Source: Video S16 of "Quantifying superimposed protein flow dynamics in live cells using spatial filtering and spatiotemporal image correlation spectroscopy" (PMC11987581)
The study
The authors combine spatial image filters with STICS, a correlation analysis that yields maps of flow direction and speed, and test this on simulations, myosin II in endothelial cells and podosomes in human dendritic cells.

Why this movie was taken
It appears to belong to the podosome test. A dendritic cell transiently expressing LifeAct-GFP (marks F-actin; greyscale) was imaged by confocal microscopy, one frame per 15 s. Bright spots are podosomes, actin-rich adhesion structures. Title cards, the first reading "Original Image", separate sections. Arrows are STICS vectors; their colour appears to follow speed, though no key is given. Vectors may come from a filtered series (probably Gaussian blurred, sigma 7 pixels) while drawn on the original image. A dotted line surrounds the analysed area. Labels give K (undefined), frame and time; the clock may restart between sections. Scale bar 10 µm; reference arrow 0.4 µm/min.

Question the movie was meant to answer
What directions and speeds of actin signal flow does STICS report across the podosome-bearing area, and how do they vary over space and time?

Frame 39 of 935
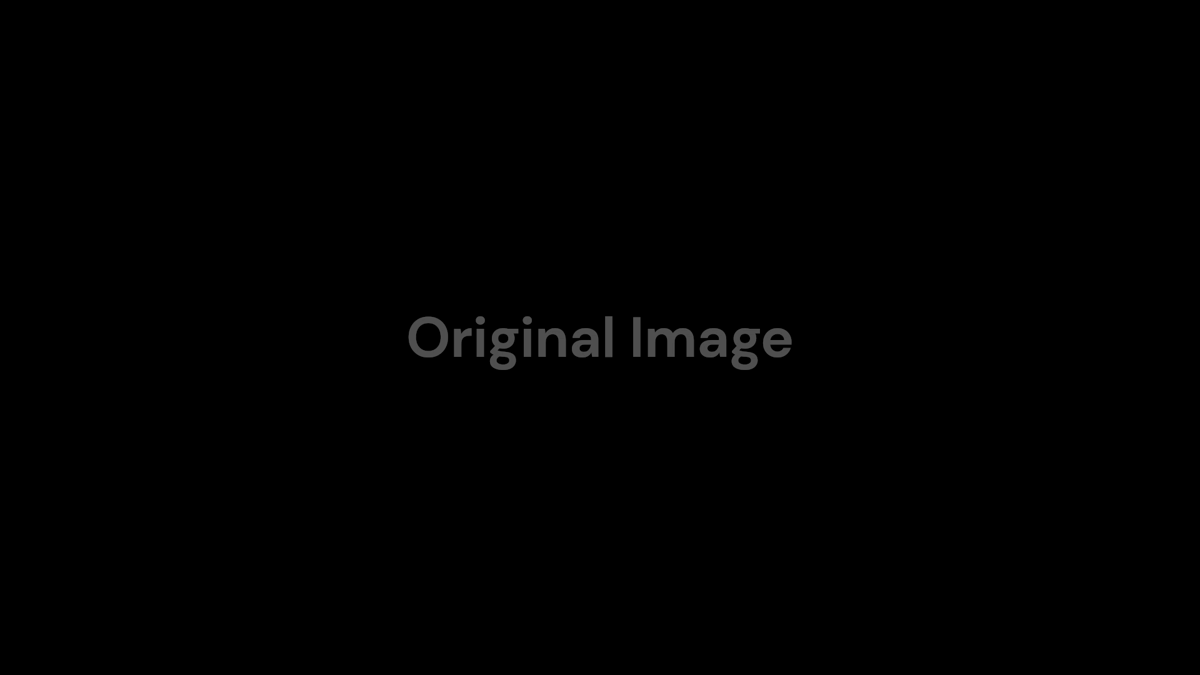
The system is the ventral, substrate-facing actin cytoskeleton of a human dendritic cell, probably organised into a cluster of podosomes. From other work, each podosome has a core of Arp2/3-branched F-actin encased in linear filaments that pushes the membrane against the substrate, an adhesive ring of integrins, talin and vinculin, and myosin IIA-bearing actin filaments that radiate from the core and link it to its neighbours (PMC6858452). Core polymerisation and filament contraction oppose each other, so dendritic cell podosomes oscillate in F-actin content, with periods of several minutes, and neighbours are coordinated in waves about 3 µm across (PMC10202956). Dendritic cells use podosomes to adhere, probe and locally degrade matrix as they migrate.

LifeAct-GFP reports where F-actin is dense, and STICS will ask whether that signal moves coherently across the cluster, in which direction and how fast. A vector could reflect sliding podosomes, filament flow between them, or neighbouring cores brightening and fading in sequence, a wave of turnover without transport of actin. Sampling every 15 s should follow slow drift but only coarsely resolve the fastest fluctuations.

The cell's state cannot yet be read: this frame holds only the "Original Image" title, so podosome number, arrangement and movement remain unknown until the actin images begin.

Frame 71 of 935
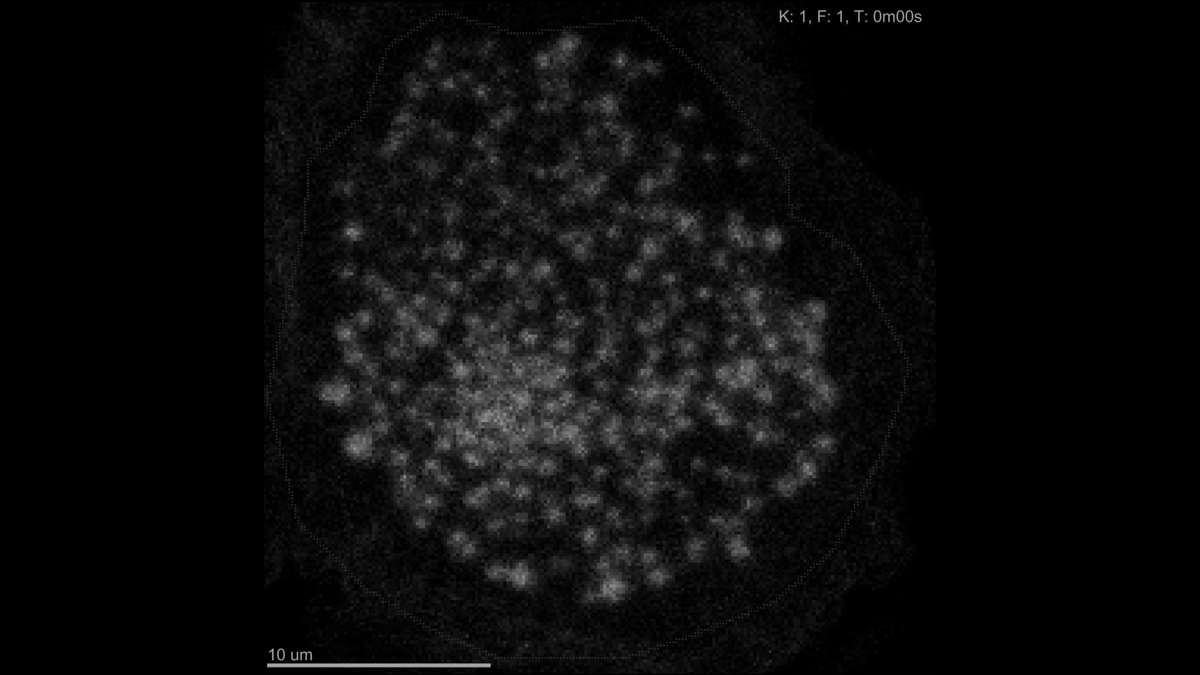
The dendritic cell has built one large podosome cluster on its ventral side, which supports the earlier guess. LifeAct-GFP picks out roughly 200-280 F-actin cores, each about 1 µm wide and mostly 0.8-1.4 µm from its nearest neighbour, across roughly 25 µm. That tight spacing fits cores linked by a shared actomyosin network, though the network itself is not resolved here. Dim F-actin surrounds the cluster and continues past the analysed outline, so the cell spreads beyond its podosomes.

The cores are not uniform. Several along the cluster's margin are large and bright, perhaps growing or fusing, while an off-centre patch merges into a haze that could be tightly packed cores, inter-podosome filaments or actin lying above the focal plane.

This is time zero without vectors, so direction cannot be read. At 0.4 µm/min, actin would move only 0.1 µm per frame, a small fraction of a core's width, so brightness fluctuations could easily mask or mimic drift.

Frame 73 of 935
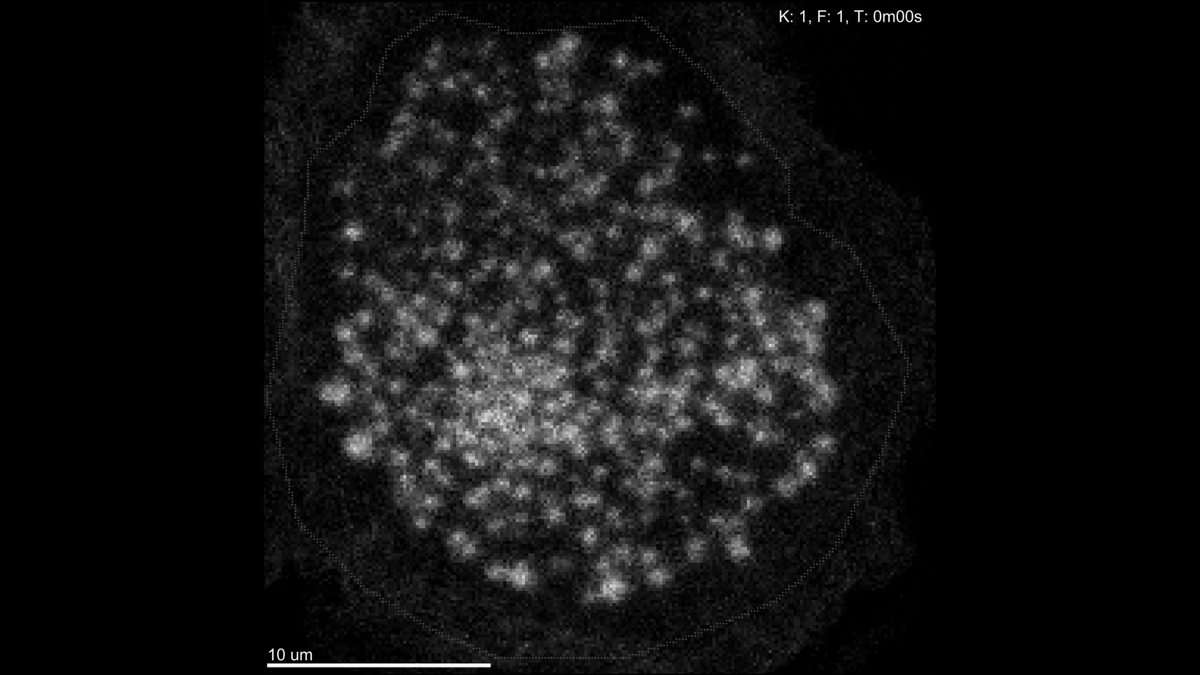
The podosome cluster has not changed: the clock still reads zero and every core keeps its place and shape. The whole picture, lettering included, has brightened together, so this is the title fading into the same image, not a burst of actin polymerisation or more LifeAct-GFP binding.

At this brightness the cluster's organisation is easier to read. Podosomes are sparser and their cores mostly dimmer toward the end farthest from the hazy patch, and small pockets a few micrometres wide hold few or no cores. Such unevenness probably reflects local differences in podosome assembly, lifetime or age, but one time point cannot separate these. Several cores remain distinguishable within the haze, which favours crowded podosomes in a raised F-actin background over a purely out-of-focus structure, without excluding actin above the focal plane.

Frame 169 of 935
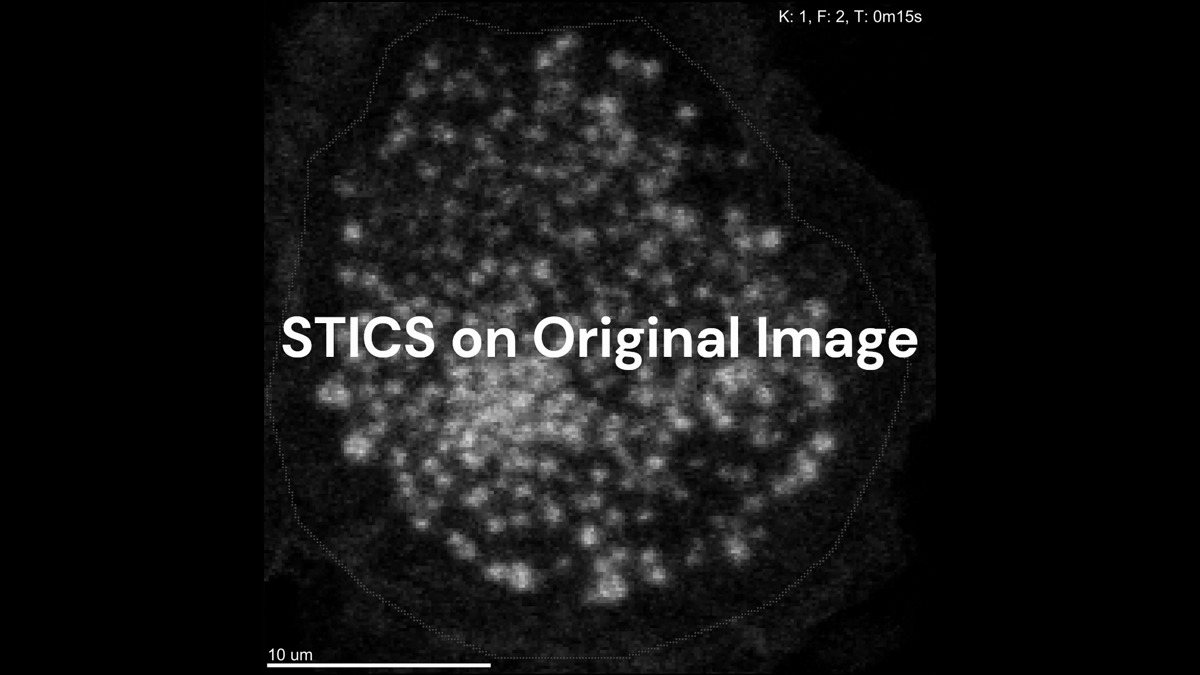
The podosome cluster holds its overall layout while individual cores remodel their F-actin within tens of seconds. The clock never passes 45 s and repeatedly returns to zero, so a short opening window is being replayed; the cores are not reversing.

The clearest gain is at the sparse end, where a gap about 2-3 µm wide, almost without cores at time zero, fills with several new F-actin spots by 30-45 s. F-actin around the gap stays level, so the new cores are probably built in place. The clearest loss is a group of cores inside the margin that opens into a gap by 30 s. Nearby, a compact bright clump next to a core-poor pocket loosens by 45 s into several separate spots. The large marginal cores stay within about a core's width of their starting places, and the pocket and the hazy patch both persist.

Such patchy change with little net displacement fits local imbalance between core polymerisation and disassembly, perhaps with small actomyosin-driven shifts. The zero-time image is grainier, so fine merging is uncertain. No vectors are drawn yet; the STICS title only announces them, so coherent flow remains untested.

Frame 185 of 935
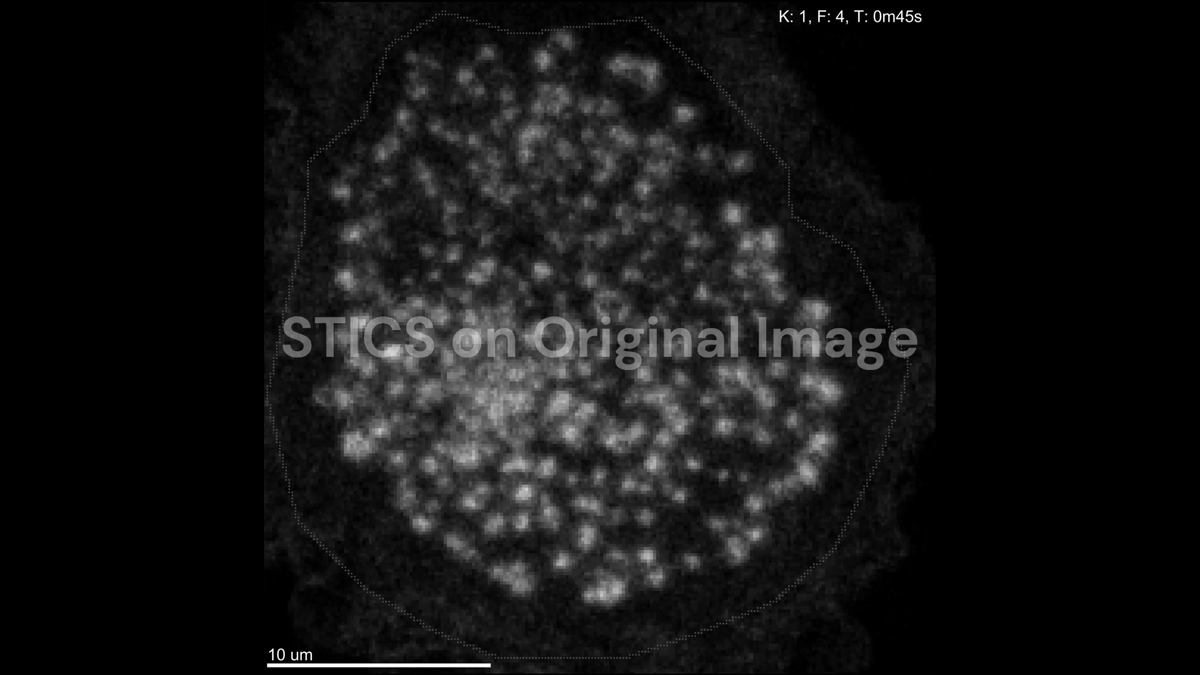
The podosome cluster replays the same 15-45 s of cell time, so this is no new interval, but it shows neighbouring podosomes remodelling their F-actin out of step. One large marginal core beside the hazy patch, still bright at 30 s, is dim and spread out by 45 s, while the large core next to it persists. At the sparse end, two separate marginal cores become joined by a short F-actin arc, and along the flank between there and the loosening clump, LifeAct-GFP strengthens into a tighter group of spots.

Opposite changes only micrometres apart argue against uniform bleaching or a focus shift as the sole cause. They fit local Arp2/3-driven assembly and disassembly, though neither Arp2/3 nor myosin is seen. The arc could be fusion, splitting or a new core between two old ones.

The hazy patch resolves into discrete cores on its inner side, but the 15 s image is also grainy, so some of this gain may be image quality. No vectors are drawn yet.

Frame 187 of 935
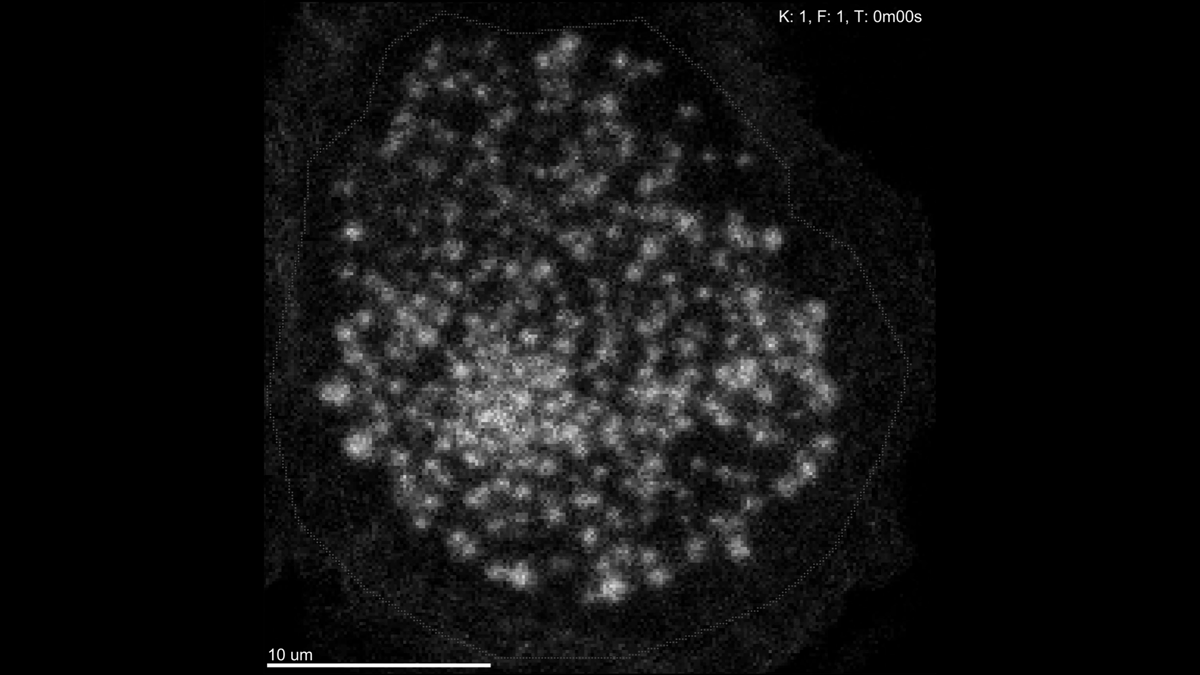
The podosome cluster has returned to time zero of the same window, so no new cell time has passed and the change must be read backwards. Read forward to 45 s, the middle of the cluster shows F-actin turning over faster than the podosome array rearranges. One core bordering the hazy patch toward the sparse end keeps its place and brightness. Its close neighbour loses about half its signal, while a larger, elongated core brightens about 1 µm farther away, and several cores between there and the opposite flank fade.

In the 15 s image already replayed, the fading neighbour and the growing core are both bright, so one did not slide to become the other. Local disassembly and assembly side by side is therefore the better reading. Such replacement could give STICS an apparent displacement without transport of actin. The title has cleared, but no vectors are drawn yet, so coherent flow is still untested.

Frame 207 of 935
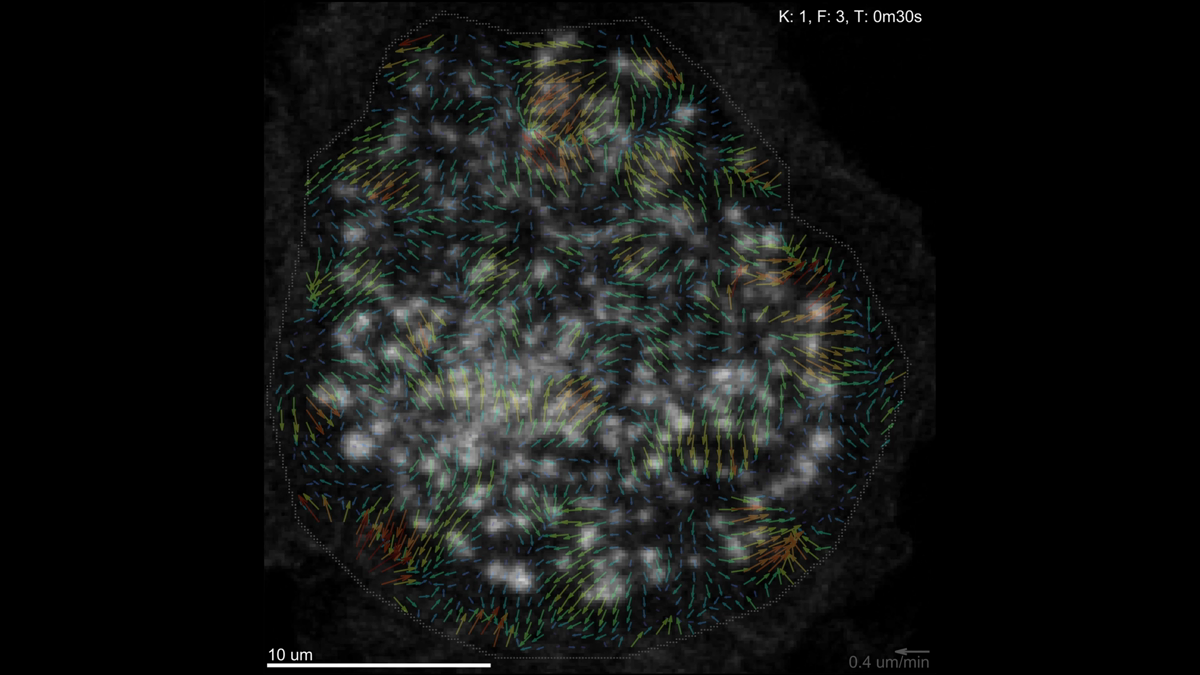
The dendritic cell's F-actin signal is not streaming as one sheet. The first STICS map breaks the cluster into patches a few micrometres wide, each fairly coherent but often opposed to its neighbours. Through the hazy patch, vectors point toward the sparse end, while a few micrometres away those beside the core-poor pocket point the opposite way. At the margin flanking the loosening clump, they fan outward. Typical vectors are near 0.1 µm/min and the fastest reach about 0.4 µm/min, with slow or disordered zones between patches.

Vector agreement is lost beyond about 3 µm, so each patch spans only a few podosomes and nothing here shows a cluster-wide drive. Some of that coherence is expected from the method: vectors stand about 0.6 µm apart, and in earlier podosome work each was estimated from a window about 2.2 µm wide, yet LifeAct vectors stayed correlated up to 8 µm (PMC5062568). Coupling through actomyosin links is therefore possible but not shown. Cores remodel between 0 and 30 s while the array holds, and the persistent large marginal core beside the haze carries only short vectors, so staggered assembly and disassembly could still produce much of the apparent flow. Some fast vectors lie over dim actin outside the cores, where weak signal makes them less trustworthy. One map cannot show whether patches persist.

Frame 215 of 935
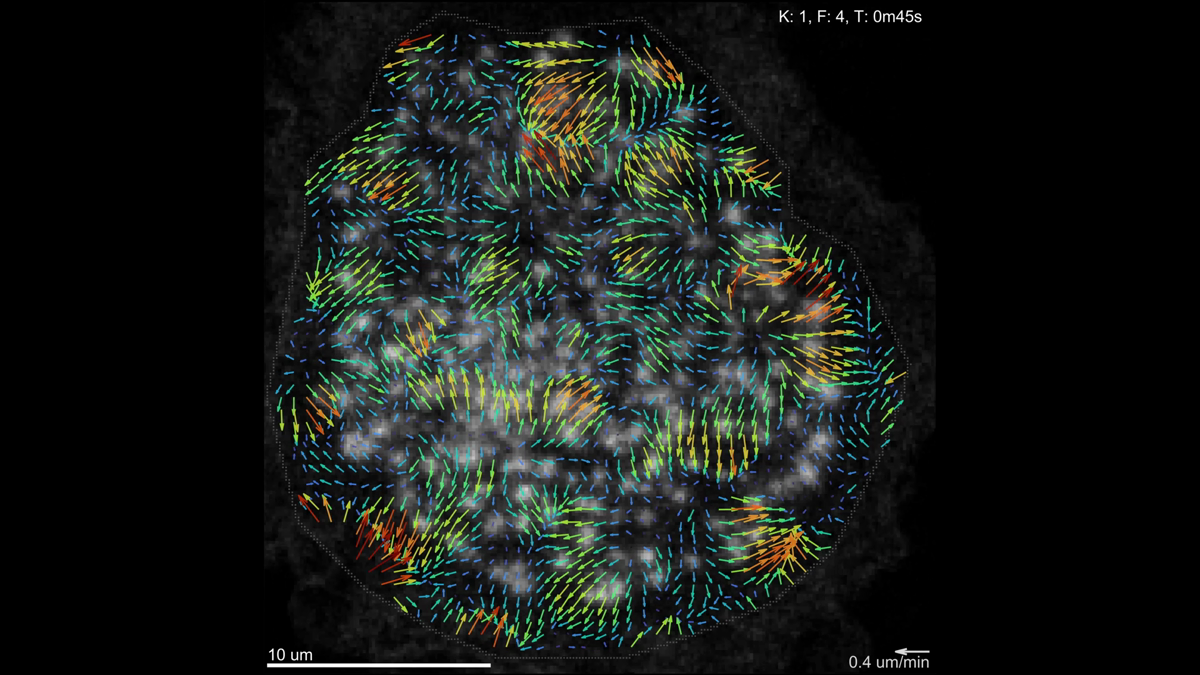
The podosome cluster keeps remodelling its F-actin one core at a time between 30 and 45 s. The large paired core at the margin below the haze fades to a diffuse patch without moving, while its large neighbour along the margin holds its place and brightness. Deeper in, a small core brightens where vectors converge from several sides.

The vector map stays the same while the cores change, so it is a single estimate, probably pooled over several frames (K still reads 1), and its sameness is not evidence that flow patches persist. The arrows are only fading in.

The fading core carries short, disordered vectors, as expected if F-actin is lost locally by disassembly rather than carried away. The persistent neighbour carries longer, aligned vectors pointing toward the margin, yet shows no visible shift; at these speeds it would move less than 0.1 µm in 15 s, too little to judge by eye. Slow drift, perhaps actomyosin-driven, therefore remains possible beneath the turnover.

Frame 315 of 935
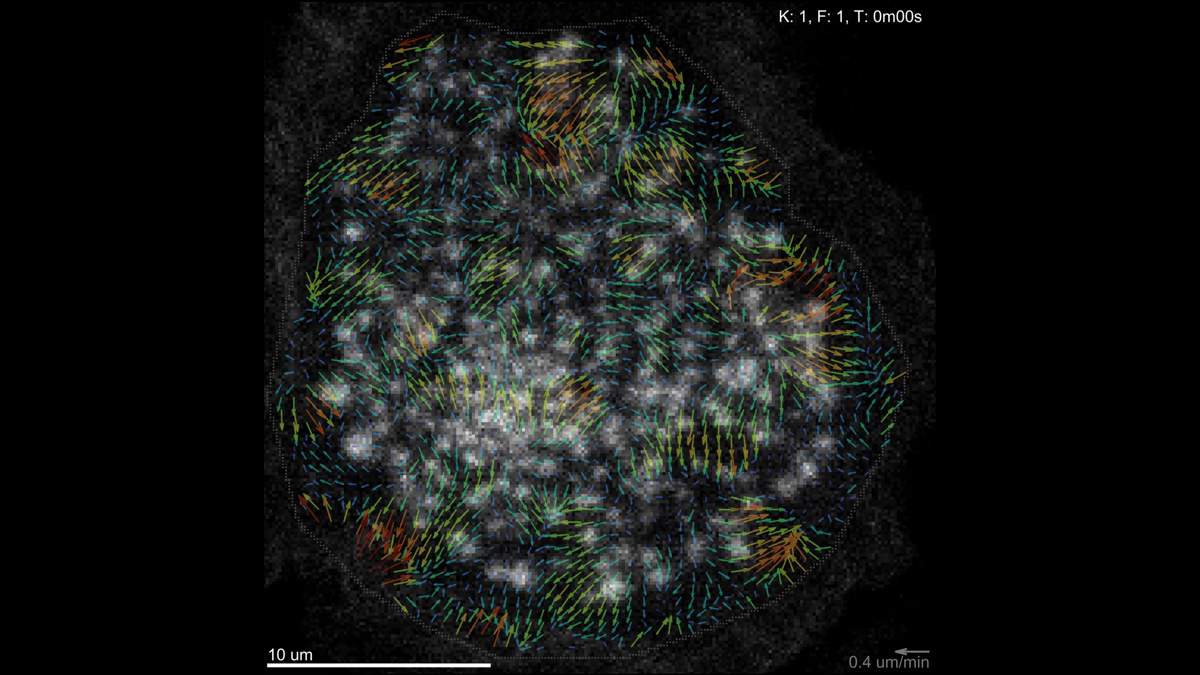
The podosome cluster has passed through no new cell time. The same 0-45 s window replays under one unchanged vector map, which is now fading out, so persistence of the flow patches is still untested.

The replay does help explain the outward fan near the core-poor pocket. Its origin sits in the loosening clump, where several bright cores at time zero give way to a dark gap by 30 s, while F-actin along the neighbouring margin persists. At 0.4 µm/min, actin would travel only about 0.2 µm in that time, too little to empty a gap roughly 1-2 µm wide. Net core disassembly is therefore the likelier cause, and losing signal from one side of a patch could itself yield vectors pointing away.

The mirror image occurs at the sparse end: where vectors converge, the initially dark gap about doubles its F-actin signal by 45 s. The map thus probably reflects imbalanced F-actin turnover in both senses. Slower actomyosin-driven drift could still contribute, and the grainier time-zero image makes the exact number of lost cores uncertain.

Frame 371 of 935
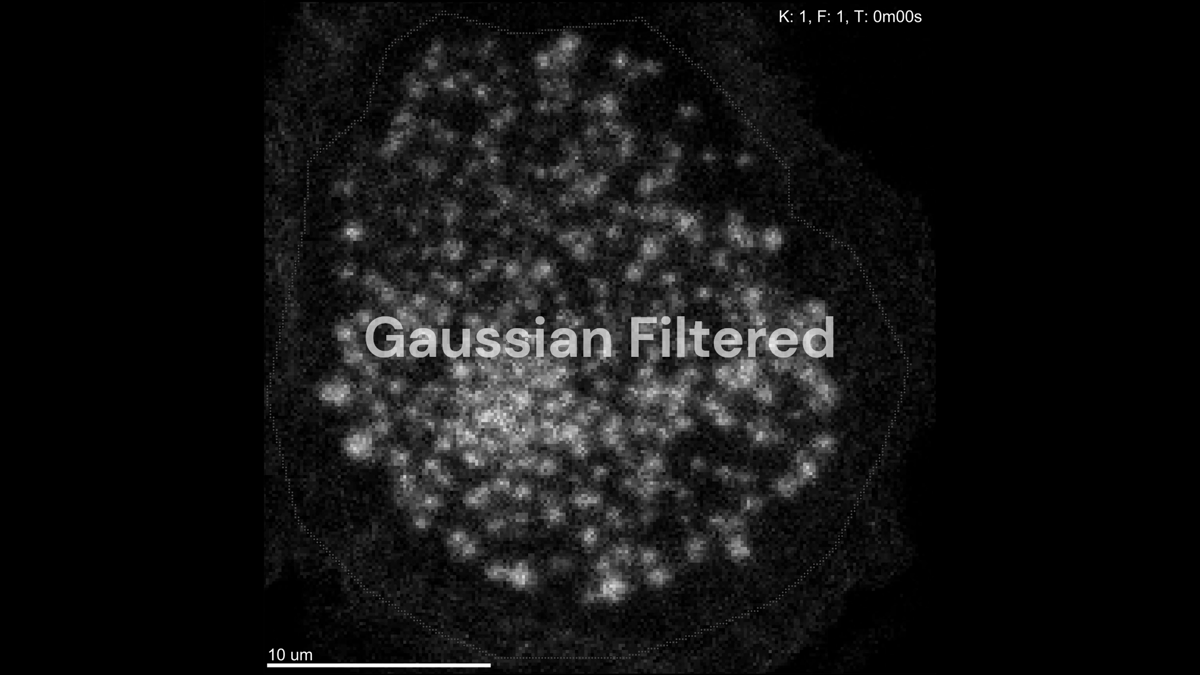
The podosome cluster has passed through no new cell time: the same 0-45 s replays, now without vectors. One local remodelling event becomes clearer. On the flank between the sparse end and the loosening clump, an elongated core at time zero has resolved by 15 s into two F-actin spots about 1.4 µm apart. Both lie near the ends of the original body, sharpen by 30 s and remain separate at 45 s, while the core beside them keeps its place. This could be one core dividing or two touching cores losing the F-actin between them. It partly explains the tighter group of spots noted there earlier.

The first map carried only short to moderate vectors over this group; its fast vectors lay in the dim gap beyond, so they did not simply track the bright cores.

The "Gaussian Filtered" title suggests that map came from unfiltered images. Blurring across neighbouring cores should damp individual flicker and may show whether broader coordinated motion remains, but individual cores are still distinct here, so that test has not yet begun.

